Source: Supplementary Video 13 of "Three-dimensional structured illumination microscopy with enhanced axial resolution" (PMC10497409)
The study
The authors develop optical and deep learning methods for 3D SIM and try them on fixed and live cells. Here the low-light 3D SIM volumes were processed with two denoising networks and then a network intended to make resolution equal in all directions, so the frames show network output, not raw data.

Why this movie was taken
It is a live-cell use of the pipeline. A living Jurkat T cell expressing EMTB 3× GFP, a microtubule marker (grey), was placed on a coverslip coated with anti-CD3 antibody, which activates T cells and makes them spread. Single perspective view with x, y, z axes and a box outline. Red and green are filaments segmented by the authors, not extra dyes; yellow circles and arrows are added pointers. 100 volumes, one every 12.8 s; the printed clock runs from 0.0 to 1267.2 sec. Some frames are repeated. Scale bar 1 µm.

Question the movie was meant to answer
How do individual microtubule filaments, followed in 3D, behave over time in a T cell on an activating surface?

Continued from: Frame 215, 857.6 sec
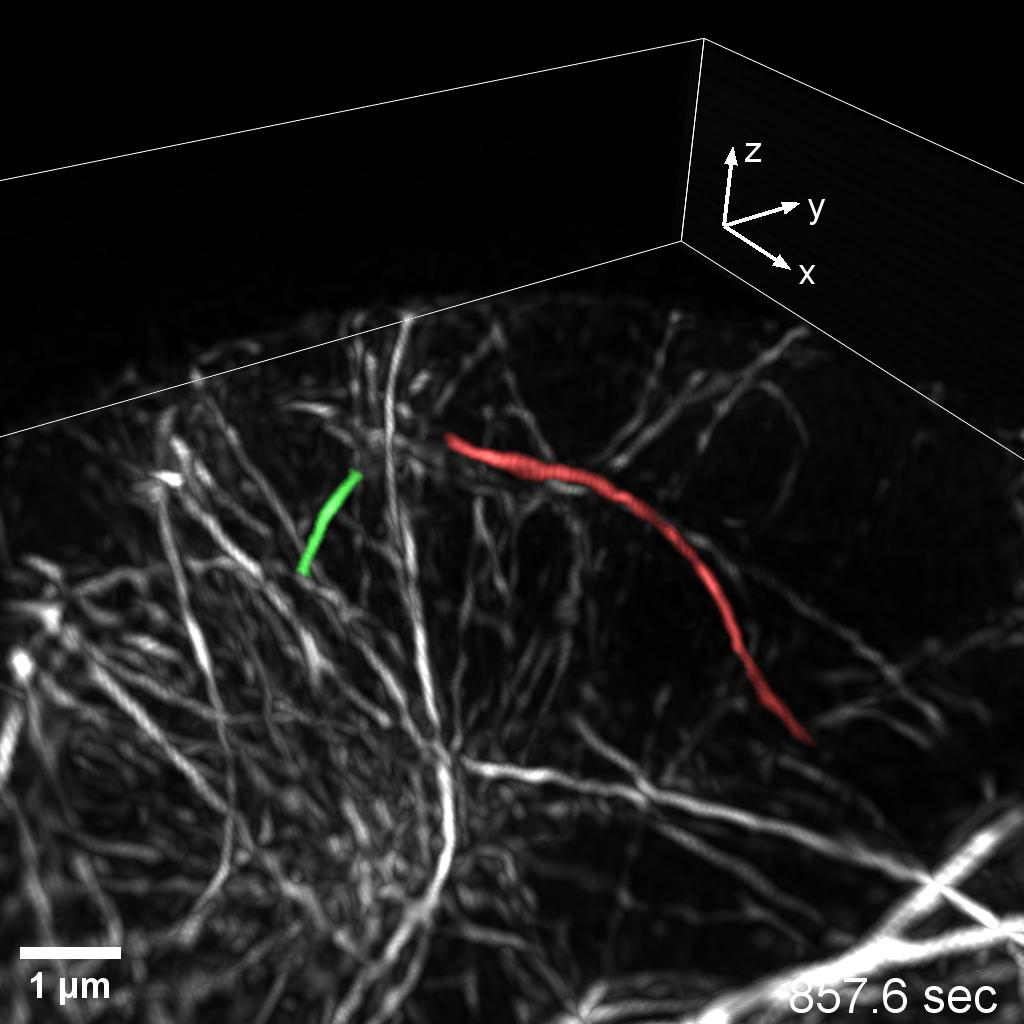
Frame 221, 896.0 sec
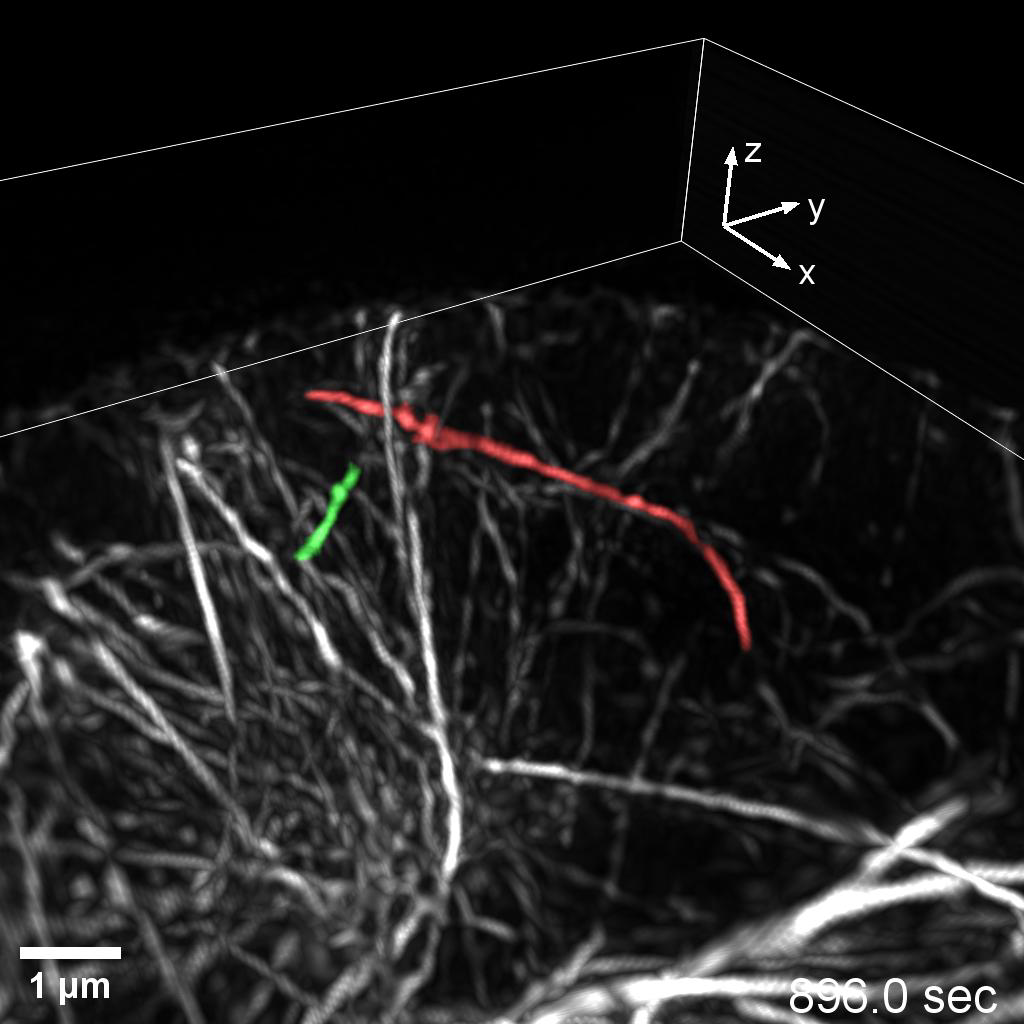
The first segmented filament shifts its traced span toward the left flank, but this is probably reassignment rather than treadmilling or end-to-end sliding. Between 870.4 and 883.2 s its upper end gains about 1.4 µm in one step, reaching the upper face of the imaged slab in side view, and its lower end loses about 1 µm. These changes imply roughly 6.6 and 5 µm/min, possible for dynamic ends. However, dim strands already lay along the gained path, and an unmarked strand continues below the vacated tip at 883.2 s. A gap opens there by 896.0 s, so a late break or some depolymerization remains possible. Its outer neighbour, nearly straight before, is now curved and fragmented, perhaps buckled.

Contacts also loosen. The oblique strand crossing the main arch fades, leaving a steeper one. The front-right fork shifts about 0.5 µm inward while the arch's inner end moves about 0.2 µm the opposite way, opening a gap from the upright bundle. The left-flank branch point dims as its strands separate, as a reversible crossing would; in the authors' companion view the organizing centre lies beside it, within about 1 µm of the coverslip. The second filament barely changes.

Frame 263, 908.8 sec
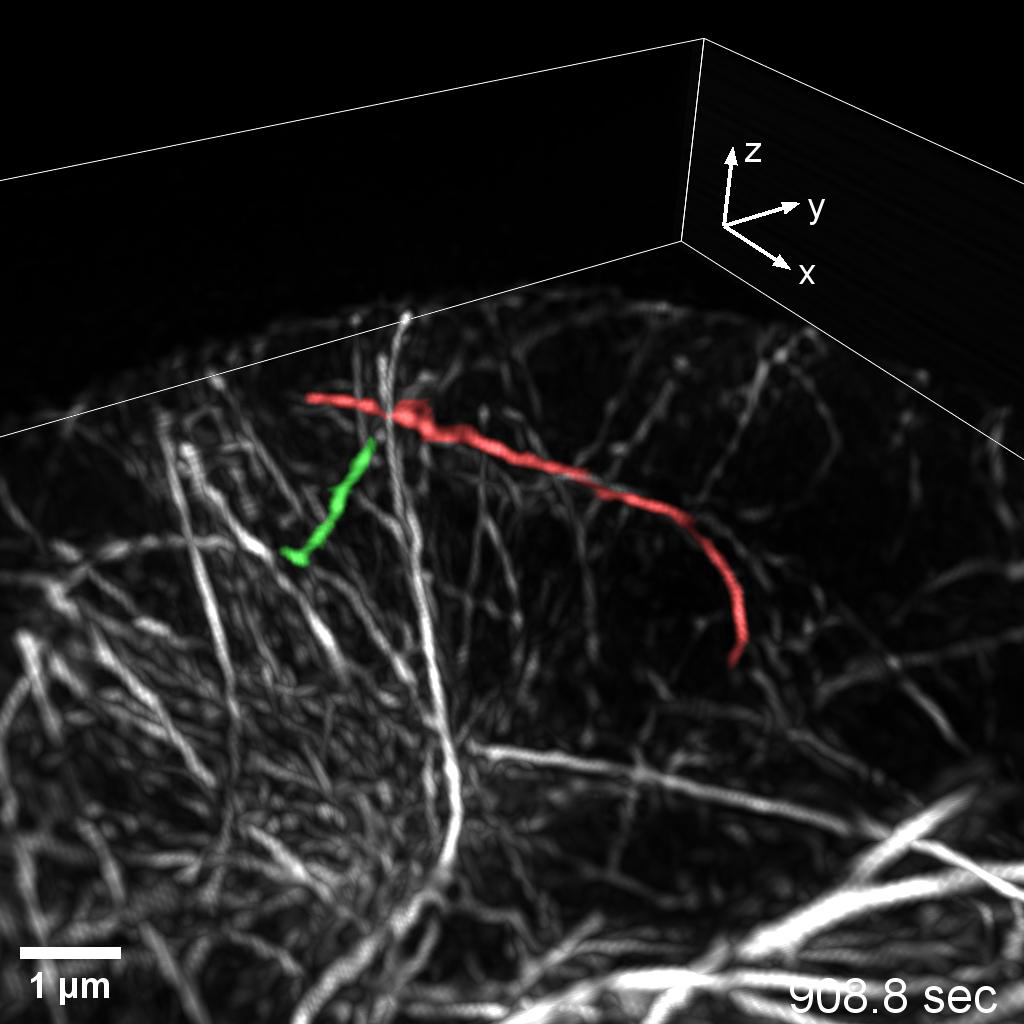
The second segmented filament probably lengthens toward the first, or its dim continuation becomes traceable. Its upper end advances about 0.3 µm in 12.8 s, near 1.5 µm/min, which is slow but plausible for plus-end growth. This halves the gap to the first filament without closing it. Its lower end gains a short sideways foot that probably belongs to a crossing neighbour. The first filament's facing end stays put, so this time the two traces are not exchanging a shared strand. Its other end curls inward by about 0.2 µm.

The upright bundle now forks near its top but reads as one continuous curve at its foot, so crosslinks may loosen in one place while strands zip in another. The horizontal strand's inner end approaches it again, partly reversing the gap reported at 896.0 sec. On the left flank, a long bundle breaks into two pieces and its straight neighbour dims and bends; severing, unbundling or movement in depth could explain these changes.

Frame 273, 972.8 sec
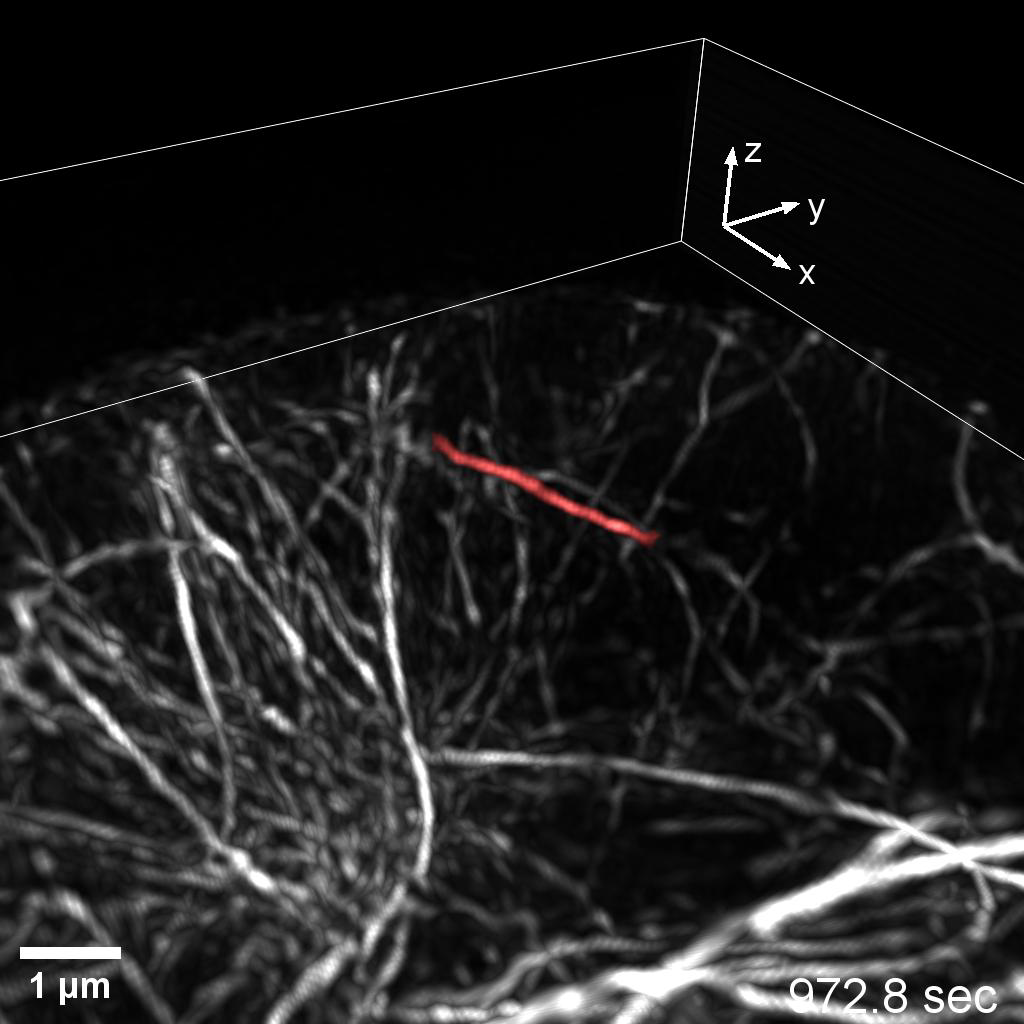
The two traced filaments lose visible continuity while neighbouring strands reconnect. The first filament shrinks from about 5.4 to 2.4 µm in projection, mostly by 934.4 s. Its upper end loses roughly 1.2 µm between 921.6 and 934.4 s, at least 5 to 6 µm/min if it depolymerizes. Yet the stretch lost is the one gained in a single step by 883.2 s, it runs to the upper face of the imaged slab, and dim strands remain along its path, so a shared strand dropping out of the trace is at least as likely. The hooked lower stretch survives as a dim, unmarked strand below the tip, so dimming or unbundling explains that loss better. The second filament shortens slightly by 947.2 s, and its trace is gone by 960.0 s; a faint strand remains near its path, so complete disassembly is unproven.

On the left flank, the pieces of the broken bundle realign by 947.2 s and form one nearly straight strand by 972.8 s. This makes severing a poorer explanation of the break at 908.8 sec; movement in depth or reversible unbundling fits better. The upright bundle shifts about 0.4 µm toward that flank, and the horizontal strand now meets it, closing the gap, probably because motors or crosslinkers draw them together.

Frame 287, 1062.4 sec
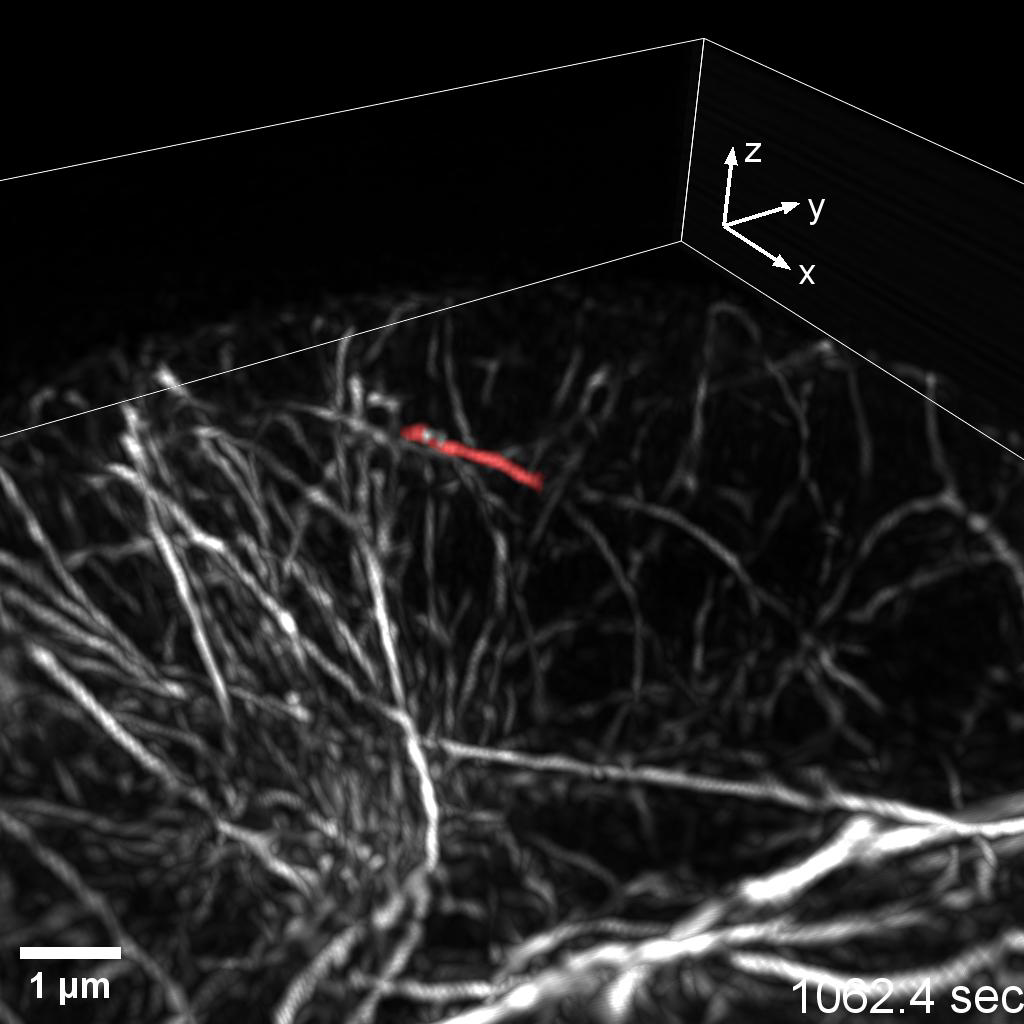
The first segmented filament loses length while a small aster-like convergence sharpens beside it. Its trace briefly reaches the upright bundle at 998.4 s, then its lower end withdraws about 1 µm by 1049.6 s and stays there, leaving it about 1.4 µm long. That averages 1.2 µm/min, slow for a shrinking plus end. Unmarked strands persist beyond the tip, although a gap has opened, so dimming or unbundling explains this at least as well as depolymerization.

One of those strands forms a smooth path into the crossing to the right of the sparse region by 998.4 s. By 1049.6 s several short filaments radiate from that crossing. It is not the centrosome, which the authors' companion view places at the dense left-flank focus beside the upright bundle, within about 1 µm of the coverslip. A minor organizing site is possible, but filaments crossing or zipping together would look similar and no growth from it is visible.

The horizontal strand straightens, suggesting tension or released compression, and merges more tangentially with the front-right bundle, as crosslinkers or motors could cause. A left-flank strand that stopped short of the upright bundle now joins it.

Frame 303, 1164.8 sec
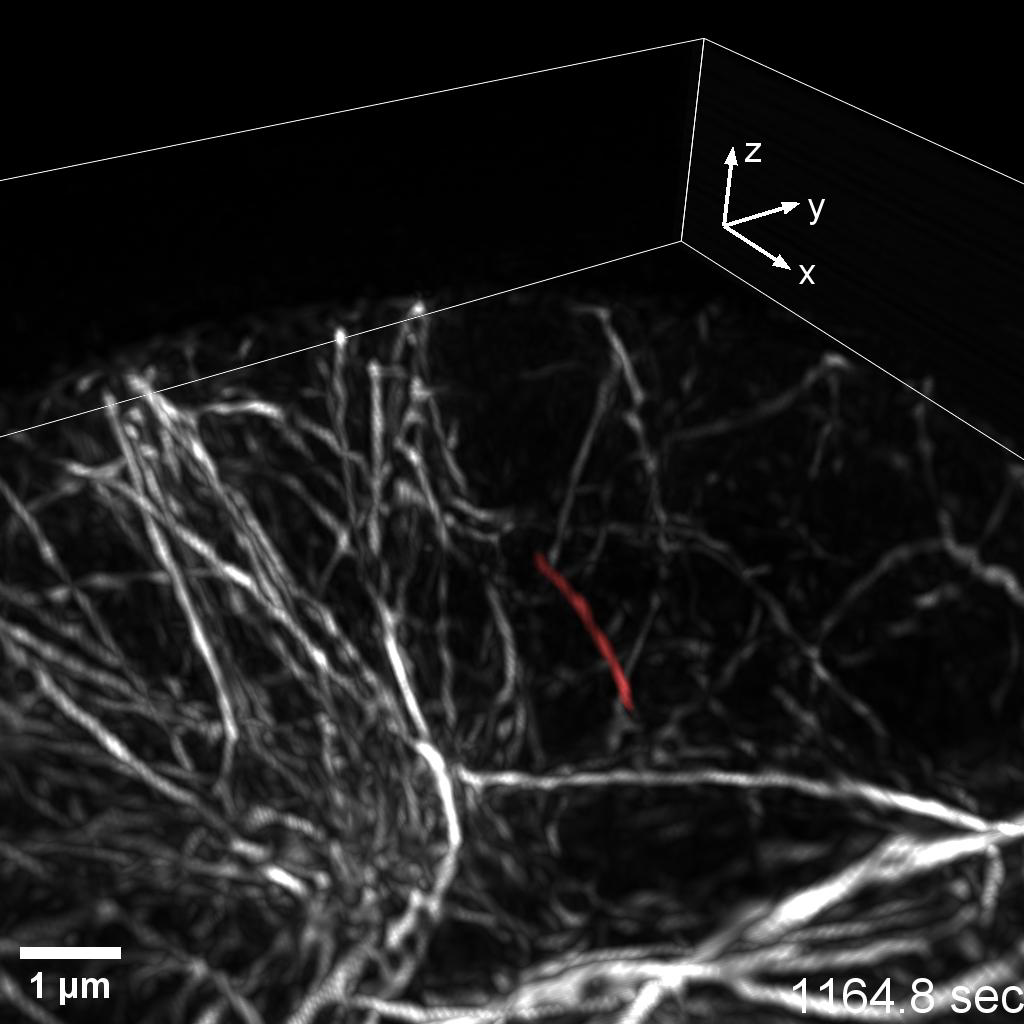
The network zips, bows and reconnects, while the first segmented filament's apparent journey is mostly reassignment of its trace. Between 1100.8 and 1113.6 sec the trace gains about 1.7 µm across a gap, and by 1126.4 sec another 0.5 µm. Those steps, roughly 8 and 2.4 µm/min, are within reach of plus-end growth, but an unmarked strand already curved along much of this path. The upper stretch, about 1.4 µm, loses its trace by 1139.2 sec; depolymerization could be that fast, yet strands persist near its old place. What is followed now is thus probably a neighbouring segment, not one filament that slid.

The aster-like convergence resolves by 1075.2 sec into one nearly straight strand running through a crossing, so it was probably a chance meeting of filaments rather than an organizing site.

At the front right, the fork's upper limb leaves the horizontal strand and closes onto the lower limb by 1164.8 sec, probably through crosslinkers or motors. The horizontal strand bows by about a quarter micrometre as its inner end shifts about half a micrometre, suggesting renewed compression.

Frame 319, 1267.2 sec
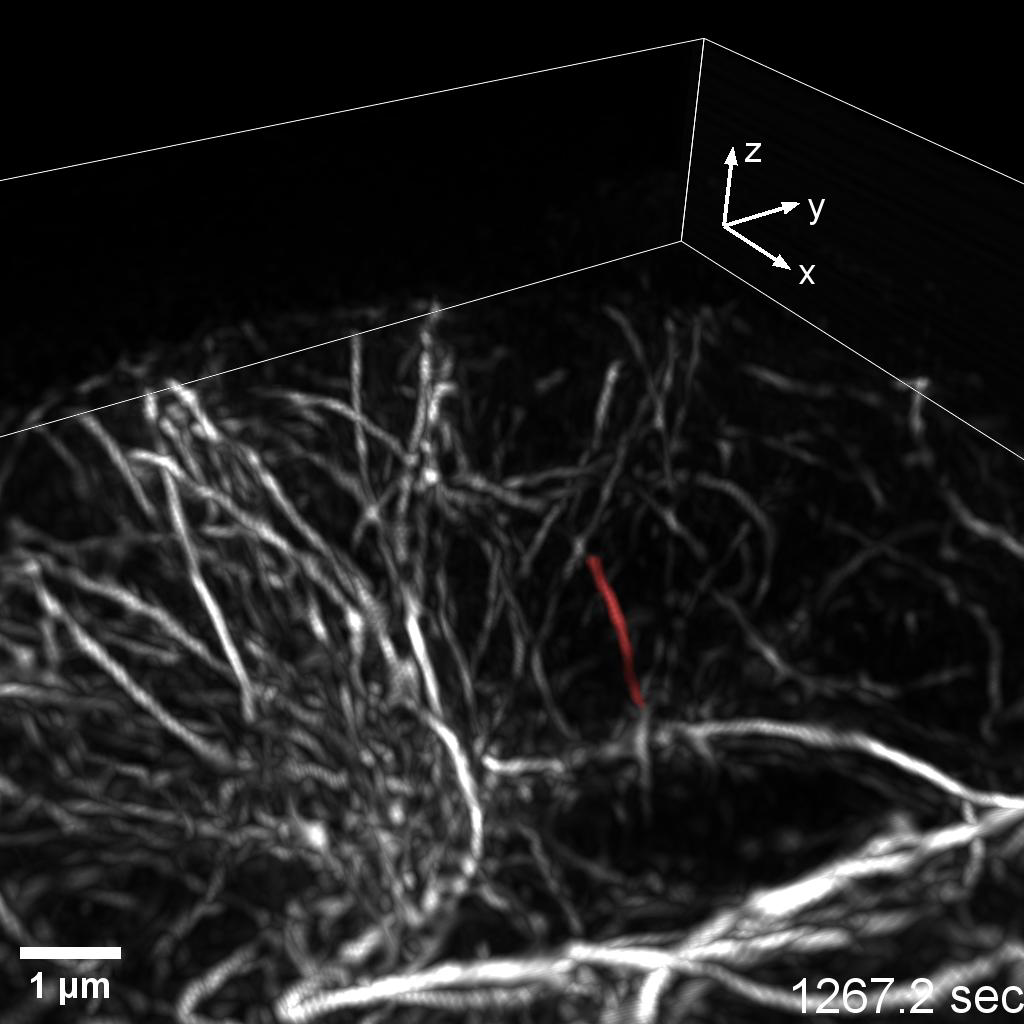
The microtubule network ends the recording still bending and exchanging contacts. The horizontal strand bows outward steadily, from about a quarter to about 0.6 µm, while both its ends move some 0.25 µm the same way. The authors' side view shows the strand staying nearly straight in depth while it rises about 0.3 µm as a whole after 1216 s, so the bow lies mostly parallel to the coverslip and the shared shift is largely lifting, or axial drift. Compression or a sideways push could bend it. Its inner stretch dims where a fine strand crosses near the segmented filament, so bundled microtubules may be separating there, though loss of polymer is possible.

The segmented filament shortens from about 1.8 to 0.9 µm by 1216.0 sec, first mainly at its upper end, then recovers to about 1.5 µm. Its lower tip gains about 0.4 µm by 1241.6 sec, near 2 µm/min, slow for a growing plus end, and an oblique strand already touched it, so trace switching is likely.

The fork limbs I described as closing splay again by 1177.6 sec, so that zipping was reversible. In the companion view the organizing centre ends about 1.5 µm nearer the cell's middle and 2 µm or more nearer the coverslip than it began. Over 21 minutes, this polarization with sliding, bending and reversible bundling is better supported than polymer turnover.

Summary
In this T cell, microtubules form a linked, three-dimensional network that bends, slides and exchanges contacts while the centrosome moves to the activating surface. The authors' companion views of the same cell place the organizing centre in the left-flank meshwork, about 3 µm above the lowest filaments at 0 s; it sinks unevenly to within about 0.5 µm by 614.4 s and shifts toward the cell's middle after about 410 s. Bundles buckle and relax by about 154 s, sag by 217.6 s, and partly zip together by 358 s. Between 409.6 and 512 s the left flank and the segmented filament both move inward from opposite sides, and the main arch humps. From 524.8 to 614.4 s the first trace extends into a long arch and meets a second. The arch flattens onto the coverslip by about 742 s while the first filament bends beside it. The two traces exchange segments, touch again at 768 s, then part. The first trace shortens by 934.4 s and the second is gone by 960 s. By 1139.2 s the remaining trace probably follows a neighbouring segment. Until 1267.2 s bundles still bow, splay and rejoin.

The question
Partly. The movie clearly shows filaments and bundles bowing, moving sideways and changing neighbours: buckling at 51.2–128 s, sagging at 179–217.6 s, inward movement from both sides at 409.6–512 s, arch flattening at 691–742 s, and bowing at 1164.8–1267.2 s. Growth and shrinkage are less certain. The largest apparent growth, nearly 3 µm at 601.6–614.4 s (12–14 µm/min), has a normal speed for Jurkat plus ends, modelled near 18 µm/min [PMC7817182], but the new stretch lies flat along the upper face of a slab only about 4 µm deep, so sinking into view fits too. The loss at 921.6–934.4 s removes a stretch that had appeared in one step by 883.2 s, so trace switching is at least as likely. Most other length changes are slow net changes with dim strands beside the ends, and volumes 12.8 s apart can miss whole growth or shrinkage episodes. The marker does not identify ends, and without a non-activated cell the movie cannot attribute any behaviour to activation.

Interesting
First, filaments radiate from a dense left-flank focus from 512 s, matching the organizing centre the authors track. Its descent of roughly 3 µm and later inward shift look like centrosome polarization, which in other T cells depends on dynein [PMC6608937]. I am fairly sure of the movement, although it jitters by about half a micrometre between volumes, but not of the motor; centrin labelling with acute dynein inhibition would test it.

Second, bundles zip and splay reversibly: tips rejoin by 243.2 s, and a fork closes by 1164.8 s then reopens by 1177.6 s. Weak crosslinkers or motors could do this. I am fairly sure of the contact changes in projection, less so of true binding. A low-expression or different label (EMTB might itself affect bundling) and motor inhibition would help.

Third, filaments pressed near the coverslip buckle: the main arch humps at 512 s and flattens by about 742 s, the first filament hooks beside it, and the horizontal strand's bow rises from about a quarter to 0.6 µm by 1267.2 s, mostly parallel to the coverslip. I am confident of the bends but not of the load; myosin II or dynein inhibition, with actin co-imaging, could separate compression from sideways push.

